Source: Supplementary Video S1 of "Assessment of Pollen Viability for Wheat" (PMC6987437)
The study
The authors compare ways of testing whether wheat (Triticum aestivum) pollen is viable, including germination on artificial media and on the stigma, staining, and impedance flow cytometry. All tests needed mature pollen, so the anther stage at harvest mattered. Spikes were cut from greenhouse-grown plants at the beginning of anthesis and kept in water.

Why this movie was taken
It documents the floret stage used as the pollen source. One floret is filmed as a time-lapse in a single view, after awns, glumes and lemmas were removed to expose the inside. The paper names the anthers (yellow), filaments, lodicules and stigma as the parts to follow. Colours appear natural; no stain or fluorescent marker is mentioned for this movie. The wheat line is not stated. The legend gives 161 images and "a time interval of 8 minutes", probably the total duration; this file has 112 frames, so the time per frame is uncertain. No clock is printed. Scale bar 1 mm.

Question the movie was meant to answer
Which parts of the opened floret change in position, size or shape around anthesis, how, and when relative to one another?

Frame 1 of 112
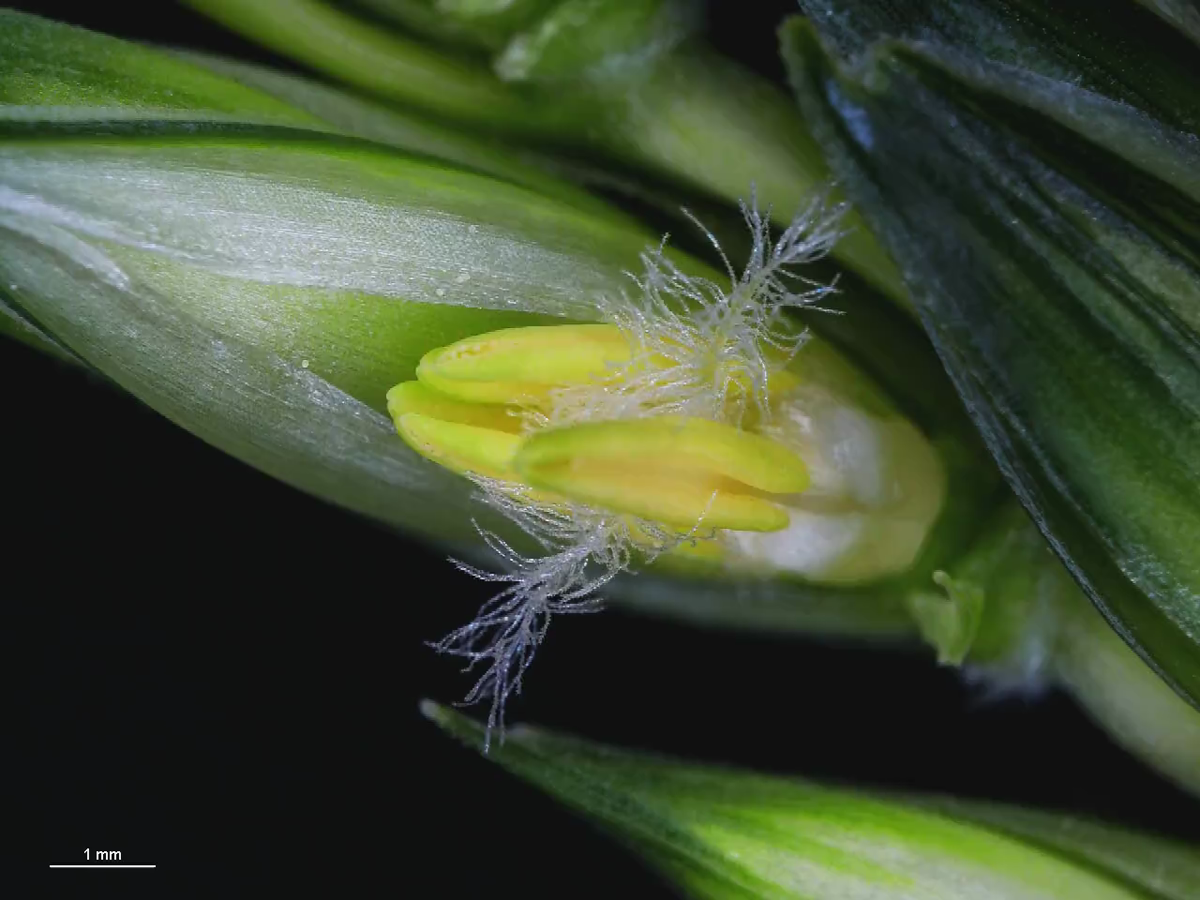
The floret is at the brink of anthesis: its male and female organs look mature, but its anthers still sit low, packed around the pistil. With the lemma removed, three two-lobed anthers lie against the palea, and two feathery stigma branches spread out between and beyond them, offering a large receptive surface. The glassy, convex bodies at the base, with paler flaps against the ovary, are probably the lodicules, already turgid; in wheat generally the basal half of each lodicule is convex and the tip flat (PMC7970976). The front filament already shows as a thin strand, about 0.6 mm of it between the tips of its anther's basal lobes and the lodicules, while the other two are hidden.

In wheat generally, turgid lodicules push the lemma away from the palea, while the filaments elongate rapidly and the anthers begin to open from the top (PMC5853862). The anther walls dry and split along the stomium, shedding pollen that stays viable only briefly. Here the lemma is gone, so the lodicules have nothing to push open, and the movie can show how filament growth, anther opening and lodicule change are ordered in time.

The anthers are plump and largely closed, but speckling along the grooves near the rear anthers' tips suggests pollen showing through a thin wall or a first slit. A few grains on the palea, roughly 50 µm across, fit wheat pollen, so slight shedding may have begun, or dissection may have dislodged them.

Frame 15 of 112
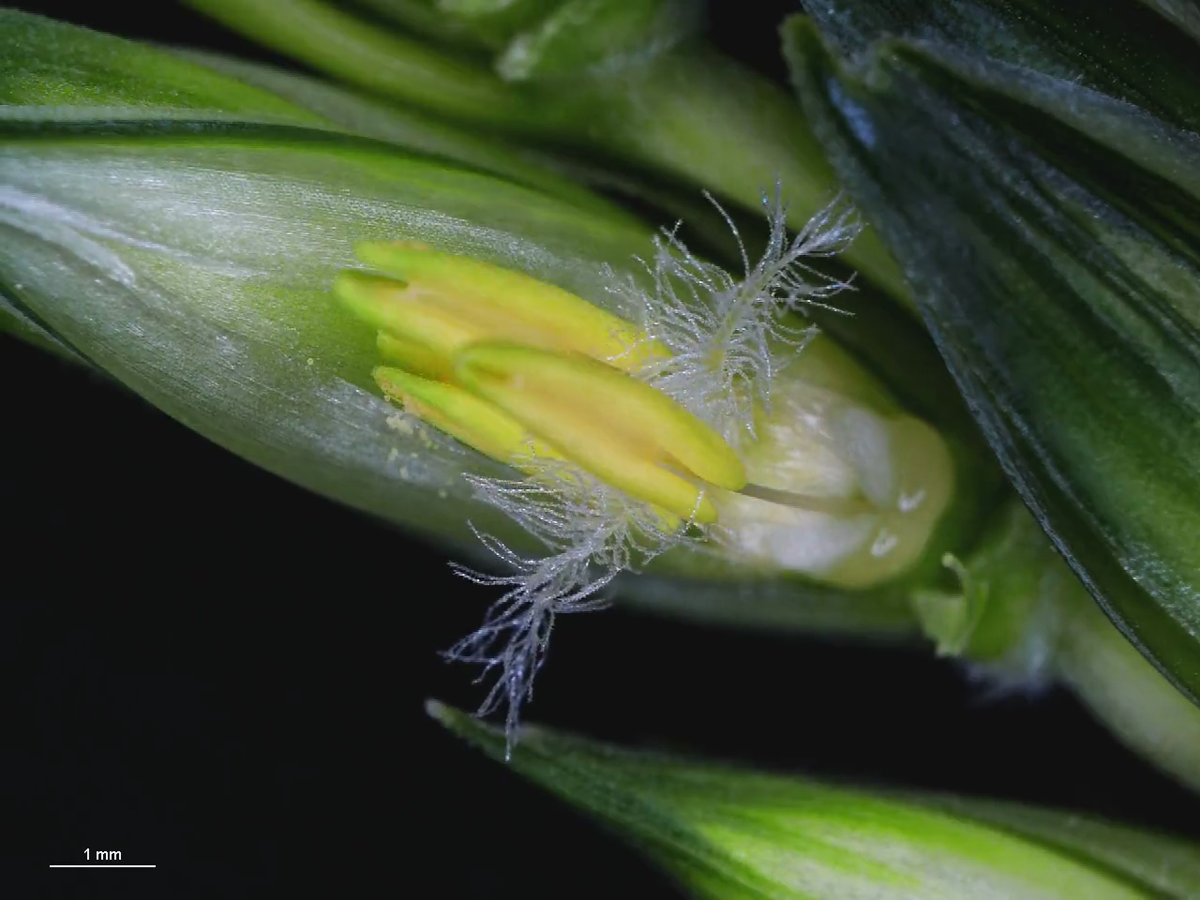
The filaments have begun rapid elongation, pushing the anthers toward the palea tip while the base of the floret swells. The filament behind the front anther lengthens from about 0.6 to 1.3 mm exposed, and that anther's base moves about 0.6 mm, uncovering more of the pale ovary. Such speed fits turgor-driven expansion of existing cells, as described for grass filaments, rather than cell division. The front anther advances and tilts steadily; the rear anthers lag, then one swings outward late, probably released from contact with its neighbours.

The lodicules change at the same time. Their free edge bulges about 0.1 mm toward the floret base, while the glume behind moves only 0.02–0.04 mm, and paired highlights appear on them within the first few frames, as expected for a surface becoming more convex. This is probably continued water uptake, although the ovary shifts the same way, so part may be movement of the whole pistil. The lower stigma tip also drifts about 0.2 mm.

Pollen release overlaps this early growth. Single grains land one after another on the palea below the lower rear anther, from none to about six by frame 10, while pollen shows in apical slits on both rear anthers; a larger clump is then uncovered as that anther lifts. The front anther remains plump and mostly closed, so dehiscence is not synchronous.

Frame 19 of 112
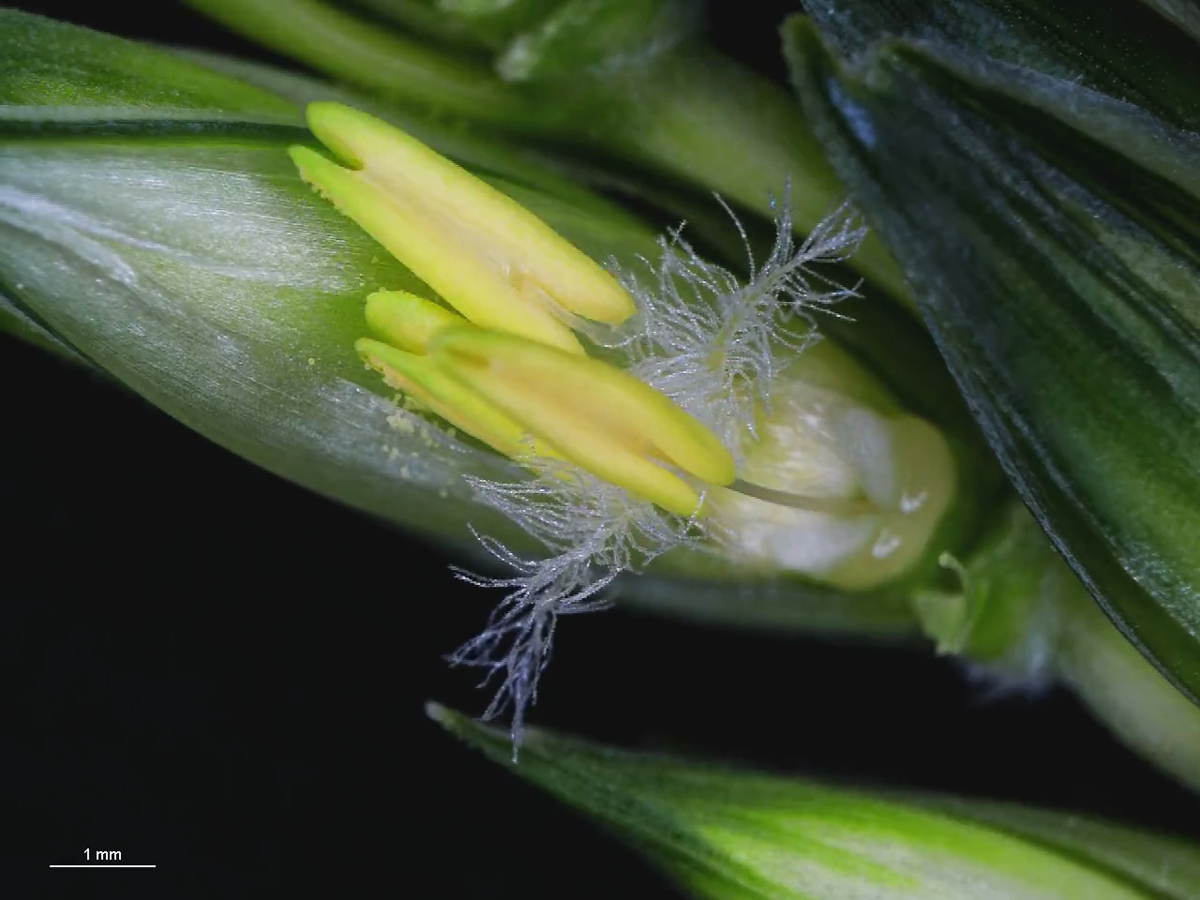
The upper rear anther is now breaking out of the cluster: its tip travels about 1.4 mm toward the palea margin, while its base advances only about 0.5 mm. Filament growth alone would carry both ends equally, so the anther is also pivoting on its slender attachment, where a pale strand, probably the filament, now shows between the basal lobes. The swing picks up after the first step and then continues steadily. This suggests sustained pushing by the filament as contact with its neighbours gives way, rather than a single snap.

The front and lower rear anthers advance only about 0.1–0.3 mm, so the stamens are not extruded in unison.

Pollen now fringes the apical edge of the upper anther's lower lobe, consistent with a stomium opening from the tip. The turn may partly have brought an existing slit into view. The lobes remain plump, so most pollen is probably still inside. The stigma tips shift by about 0.1 mm or less, and the lodicules bulge only marginally further, by about 0.02 mm, so their change has slowed.

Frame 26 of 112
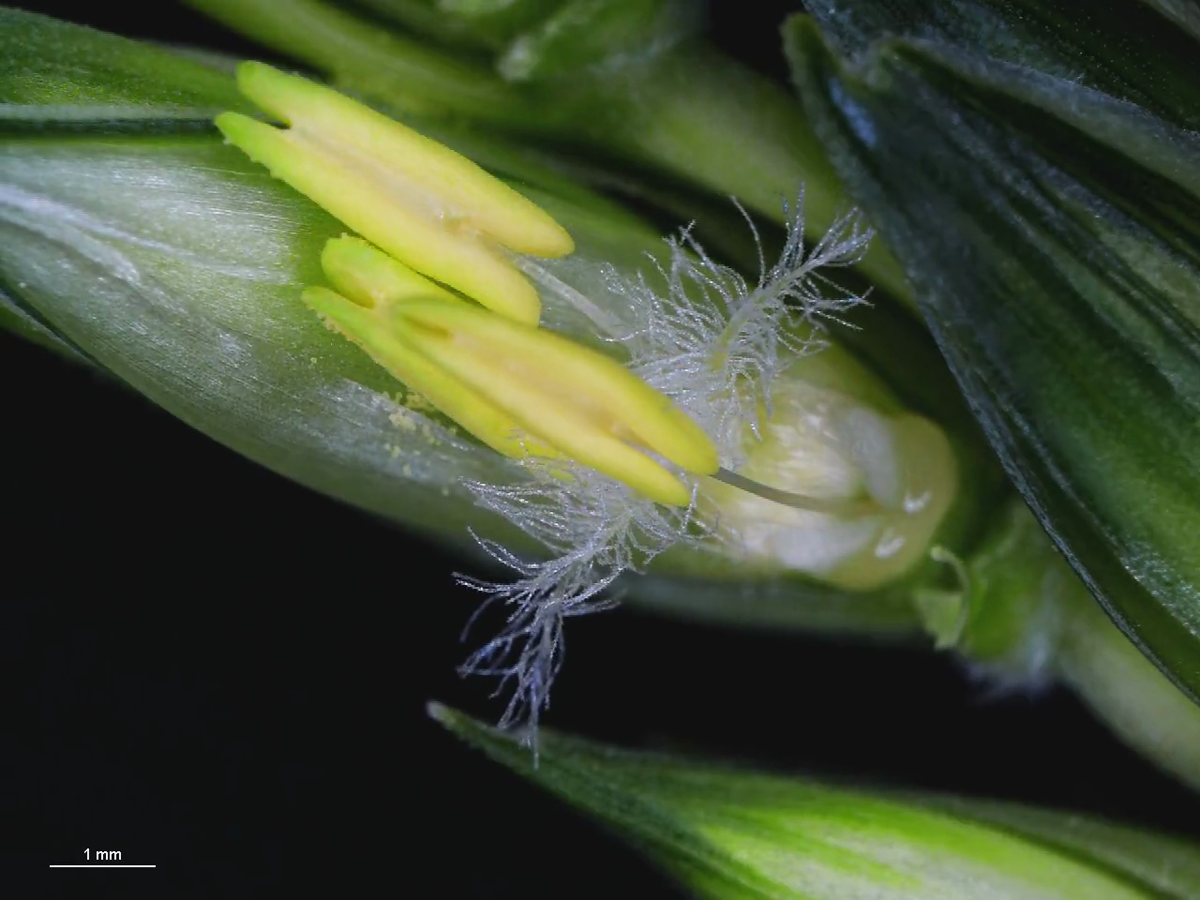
The two rear filaments are now the main sites of growth and are carrying their anthers up the palea by steady elongation. The upper rear anther has largely stopped pivoting: its tip and base both advance about 0.8 mm along similar paths, and over 1 mm of pale filament is visible behind it. This confirms that the strand seen earlier is the filament. Its base keeps roughly its previous pace, so the earlier burst at the tip was mostly rotation.

The lower rear anther, which had lagged, now advances about 0.7 mm, while the front anther's base gains only about 0.2 mm. Each filament seems to follow its own timing, perhaps through differences in water uptake or wall loosening, although release from crowding could also contribute.

Pollen still beads the apical margins of both rear anthers, but the lobes remain full and the palea gains no obvious new deposit, so elongation is outpacing emptying. The stigma tips drift toward the floret base by about 0.1 mm (upper) and 0.2 mm (lower), far more than the bract tip beside the lower one, so the stigma branches are probably relaxing or being tilted as the anthers leave them. The lodicules bulge only about 0.02 mm more.

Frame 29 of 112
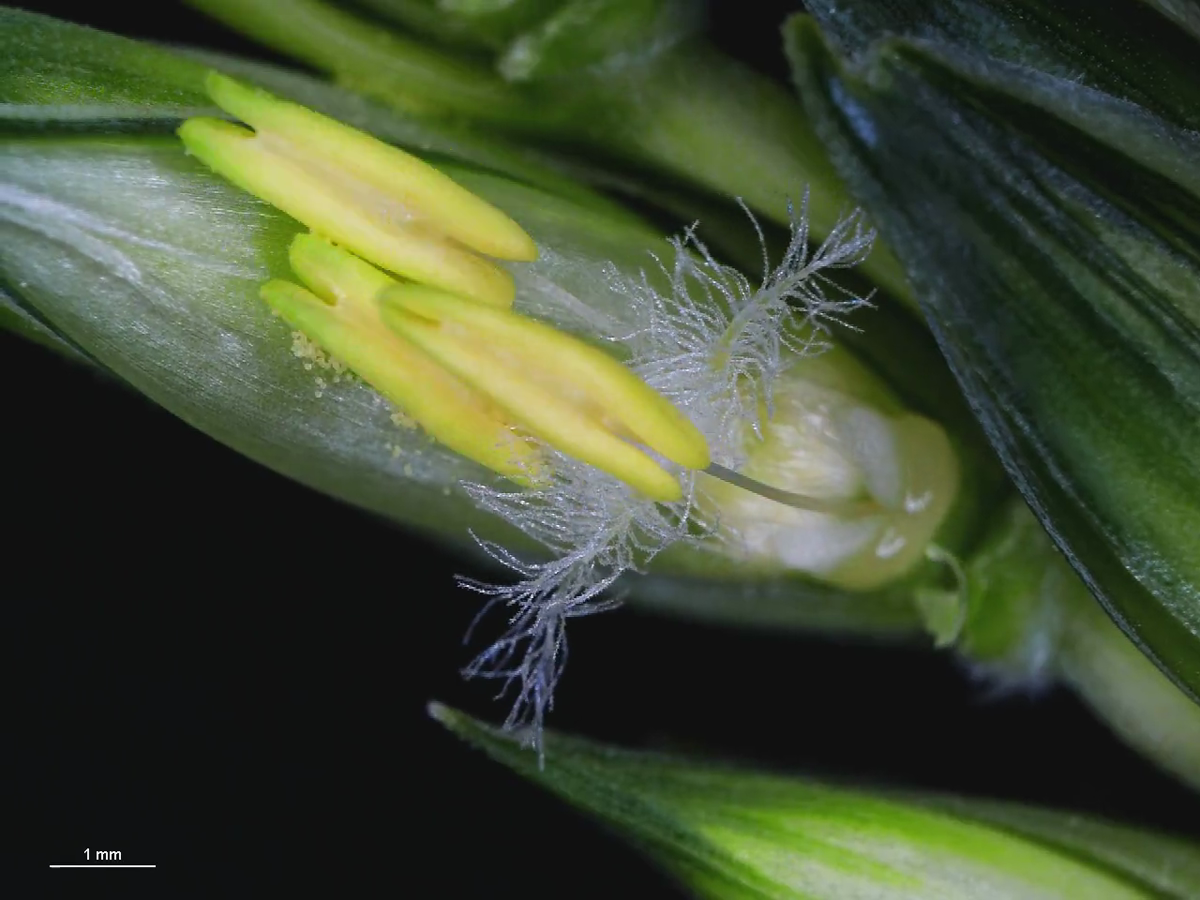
The lower rear anther has released a burst of pollen while its filament is still extending. The grains beading its lower lobe held on as it advanced; then, within a single frame step, a fresh cluster appears on the palea below the tip, distinct from the older deposit, which stays put. Grain-like speckles also appear at the anther's base among stigma hairs, so some self-pollen may be reaching the stigma, though overlap prevents confirming adhesion.

In cereals generally, drying walls pull the stomium open. Here, the slit probably widened past a threshold, or continued movement shook loose grains already exposed. The anther still looks full, so this is partial emptying, and shedding is now episodic rather than merely lagging behind growth.

Both rear anthers advance another 0.35–0.4 mm at a fairly steady pace, while the front anther's base gains only about 0.1 mm and its lobes look closed. The lodicules show no clear change.

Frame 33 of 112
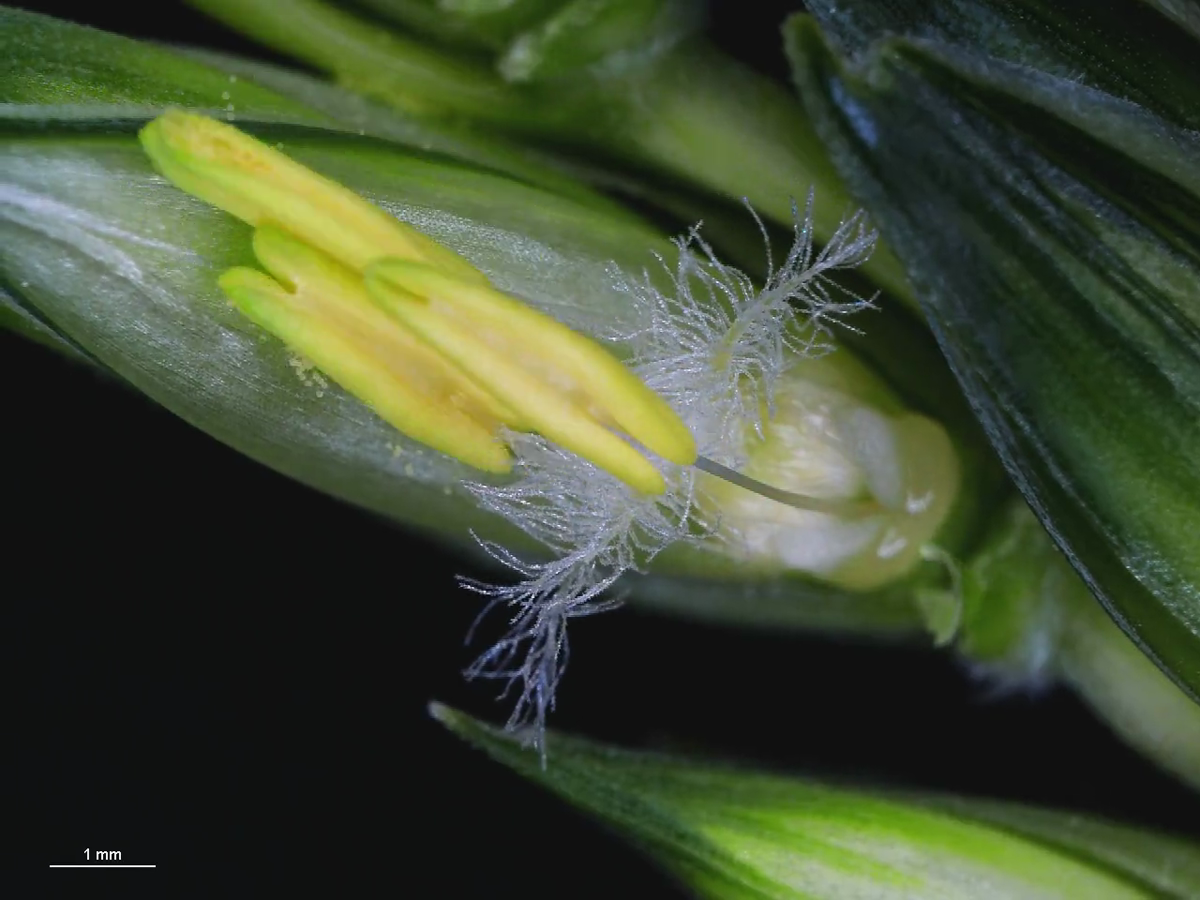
The upper rear anther has rolled about its long axis and now presents an opened slit near its tip, packed with grainy pollen. The roll happens mostly within one frame step, much faster than the filament-driven advance. Uneven drying of the anther walls, or slipping past a neighbour on the thin filament attachment, could cause it. The roll makes an existing slit visible, so its sudden appearance does not time the opening. Dark gaps then deepen among the grains, and pale grains appear on the tissue beyond the tip, so this anther is probably now shedding too.

Both rear anther tips advance about 0.4 mm, so elongation and shedding continue together. The lower anther's base slides clear of the stigma hairs, showing a grainy patch in the groove between its basal lobes, probably the filament's insertion with some pollen lodged beside it; its advancing body now hides part of the earlier pollen deposit. The front anther still lags, its base gaining only about 0.1 mm, with no clear slit. The stigmas and lodicules hold steady.

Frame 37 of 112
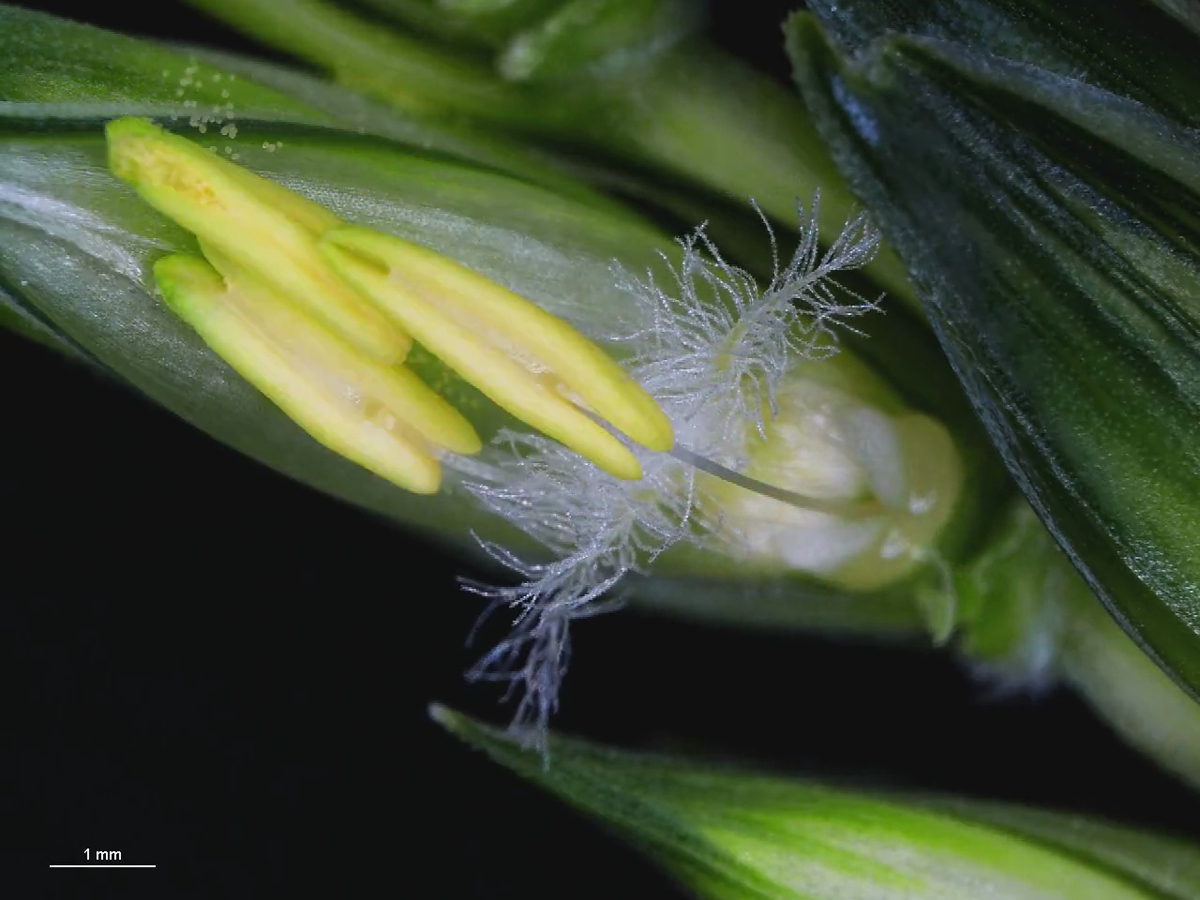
The upper rear anther is now clearly shedding. The grains on the green tissue beyond its tip increase from a few to about 20, nearly all in the first two frame steps and on tissue that was bare and exposed beforehand, so this is true release rather than uncovering. Its apical slit looks more hollowed, with darker gaps. The lower lobe still looks plump, so emptying is probably proceeding from the tip.

Filament growth continues. The lower rear anther advances about 0.6–0.7 mm as a unit and both its lobes turn into view, while the upper tip gains about 0.3 mm. The front anther's base gains about 0.25 mm and its tip about twice that, suggesting it is also tilting. For three steps the lower rear anther creeps about 0.1 mm per step and the other two much less; then all three jump in the last step. The unrelated cut green flap at the floret base jumps too, and the whole view refocuses, so this is most likely a break in recording rather than a shared growth burst.

A pale body in the groove between the lower anther's basal lobes, in line with the emerging filament, is probably the filament's insertion. Stigmas and lodicules hold steady.

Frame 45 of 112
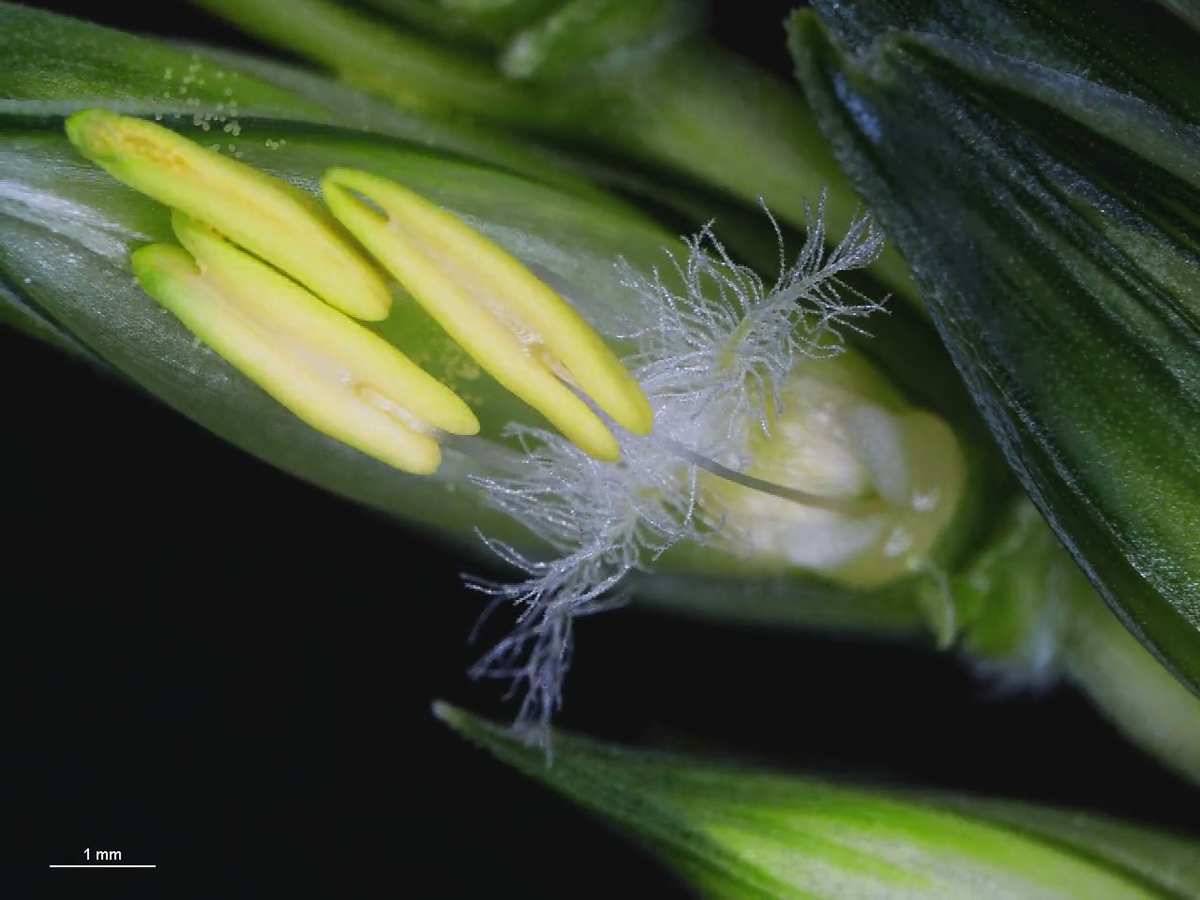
The three stamens are now separating from one another, with filament growth continuing slowly while pivoting anthers make most of the movement. The front anther's tip swings about 0.6 mm away from its neighbours, but its base gains only about 0.25 mm. Its filament is therefore still lengthening while the anther turns on its thin attachment. The upper rear anther moves about 0.4 mm at both ends, sliding clear of the front one, and the lower rear anther slows to about 0.2–0.3 mm. The movement is gradual this time, with no shared jump.

A slot at the front anther's tip widens steadily. It could be an apical stomium beginning to gape as the wall dries, or the gap between lobes turning into view; no pollen is visible in it, so opening remains unproven.

Shedding seems to have paused: the grains beyond the upper tip hardly increase, and those reappearing between the anthers are probably the older deposit, uncovered. The rear anthers remain plump, and the stigmas and lodicules hold steady.

